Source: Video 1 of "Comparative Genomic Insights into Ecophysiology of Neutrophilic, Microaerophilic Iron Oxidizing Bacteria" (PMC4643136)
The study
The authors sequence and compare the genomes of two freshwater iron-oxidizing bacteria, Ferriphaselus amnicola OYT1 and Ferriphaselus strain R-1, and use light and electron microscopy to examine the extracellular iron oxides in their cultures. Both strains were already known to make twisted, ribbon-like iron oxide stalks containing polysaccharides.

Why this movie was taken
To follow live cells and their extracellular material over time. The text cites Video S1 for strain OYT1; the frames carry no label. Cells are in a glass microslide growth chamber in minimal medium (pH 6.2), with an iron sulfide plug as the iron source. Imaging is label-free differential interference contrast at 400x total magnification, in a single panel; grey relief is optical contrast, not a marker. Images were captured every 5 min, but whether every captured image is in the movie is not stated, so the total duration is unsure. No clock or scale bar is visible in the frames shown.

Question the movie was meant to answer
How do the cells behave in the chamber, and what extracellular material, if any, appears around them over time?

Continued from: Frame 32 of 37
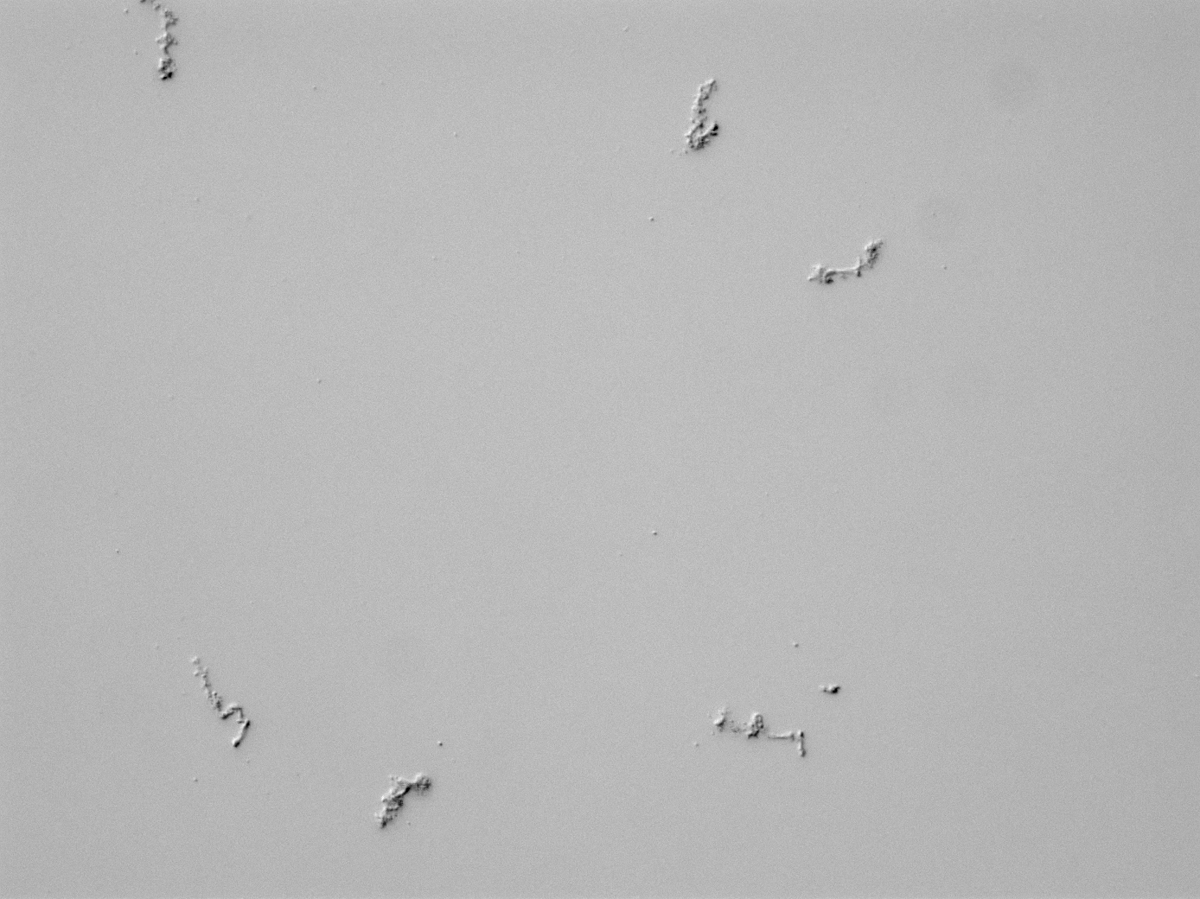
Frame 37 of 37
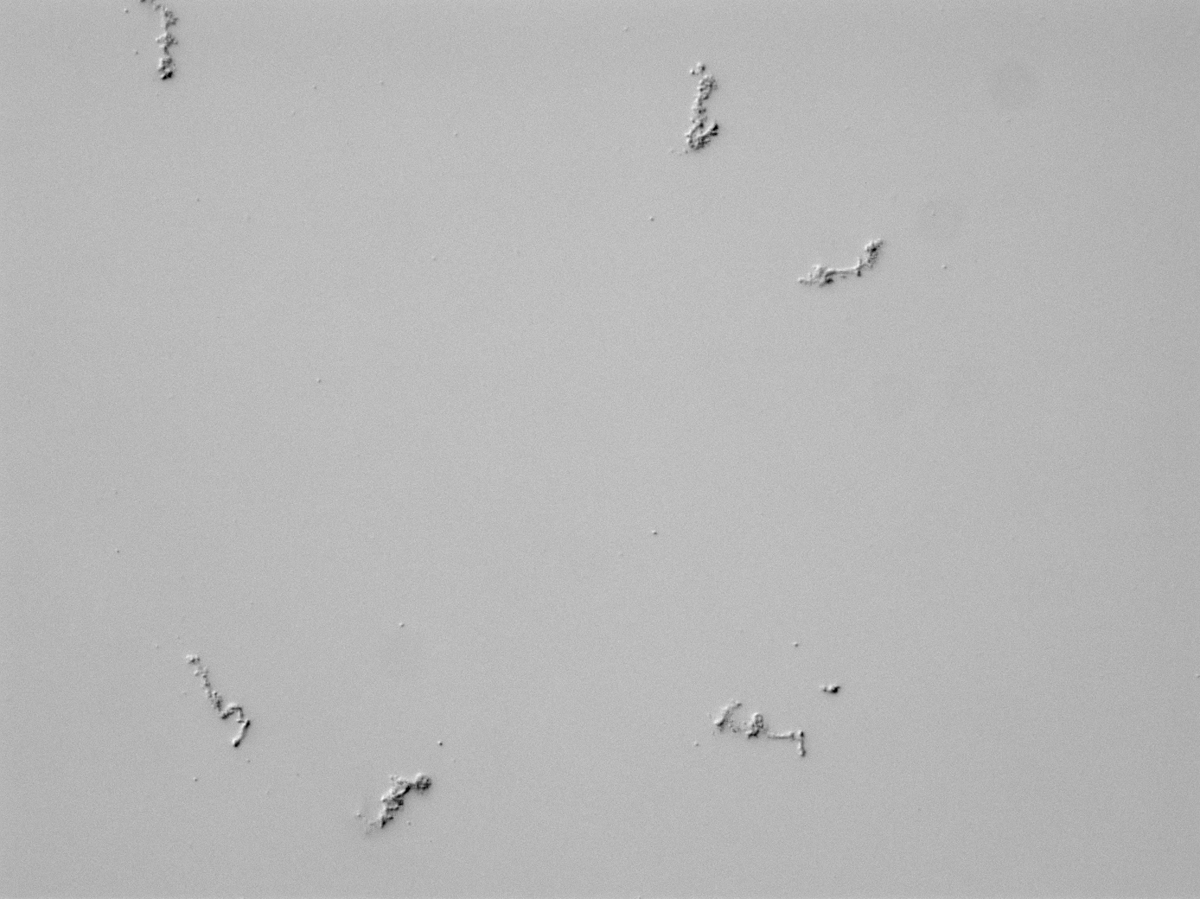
Material is still building at the free ends, and some now comes off them. The kinked piece's pointed column keeps its place, but fresh grains spread beside it, then a dense tip reaches abruptly farther out and is gone one frame later. Hazy, shifting material is left there, and at the end one grain lies clear. Cells may be leaving, or weakly bound oxide may be breaking loose or lifting out of focus.

The short piece's column does something similar: a tuft forms at its top, grows, and by the last frame sits beyond a visible gap. This fits cells shedding oxide clusters, or moving on with fresh oxide around them.

The angular piece's end knob stays in place while a new curved arm grows from it over several frames, arching back toward the middle, so deposition explains this better than unfolding. The large irregular clump's younger end draws out into a thinner tip beside its fixed knob. The hooked piece's strand advances only slightly.

One speck appears between the kinked and angular pieces for the last two frames, too briefly to call it settled. The small piece remains inactive.

Across the movie, extracellular material builds outward from persistent bases, consistent with living cells at the tips, but much of it looks granular and flexible. No cell, division or twisted ribbon is resolved, so stalk formation is not demonstrated here.

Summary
These microaerophilic bacteria gain energy by passing electrons from Fe(II) to oxygen, and must shed the insoluble Fe(III) they make without becoming encrusted. If every 5-min image is in the movie, it spans about 3 h. The chamber begins with seven attached pieces and no long extensions (frame 1). By frame 7 (about 30 min), six lengthen at one end while older parts stay fixed, consistent with cells at the tips depositing oxide, probably with polysaccharide. Separate grains already lie beside the short piece by frame 8 (35 min) and never move. By frame 17 (80 min), new material curls, branches and swings, and the kinked piece has built a knob. From frames 17 to 27 (80–130 min), the hooked piece builds a beaded strand, the short piece a column, and the kinked piece a fan. By frame 37 (180 min), the tops of the short and kinked pieces break into detached grains. Deposit area rises about 4.5-fold in all, although the upper clump's tip leaves the field near frame 18. One small piece barely changes.

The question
The movie answers this partly. It shows that extracellular material builds up locally, at the free ends of six attached pieces, while one neighbour stays inactive; frames 1, 7, 17, 27 and 37 show this best. The material is irregular, granular and partly movable, with beaded strands and loose grains, rather than a visibly twisted ribbon. It resembles the second product known from this species, short or amorphous oxide clusters called dreads (PMC11044966, PMC5513912), but the magnification cannot confirm that. Cell behaviour is only inferred: advancing tips suggest moving, depositing cells, and specks that arrive and stay may be settling cells, but no cell, division or swimming is resolved. Stalks are not excluded, nor is the material's composition shown.

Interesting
Grains come off growing ends: a row beside the short piece by frame 8, and a tuft beyond its column at frame 37. Related dread-forming strains seem to shed their oxide easily (PMC5513912), so cells here may drop oxide in small clusters as they move. Confidence is moderate for the grains, low to moderate for shedding by cells. Time-lapse at higher magnification with a DNA stain, then electron microscopy of the same spots, would test it.

New ends swing or fold, then compact and stay fixed: the angular piece's loop (frames 8–10) and the large clump's knob (from frame 27) never move again, and growth restarts beside them. Deposits may stiffen or stick to the glass as they age. Confidence is high for the motion, low for the cause. Gentle flow pulses and lectin staining of young and old segments could separate these.

Early growth points in several directions, but late extension falls mostly within one half-circle. In other iron oxidizers filaments grow toward oxygen, and early stalks are less oriented before gradients develop (PMC4888753), so a gradient may be forming here; weak flow could also bias soft tips. Confidence is low with six pieces. Reversing the gradient mid-growth, with tracer beads to report flow, would test it.

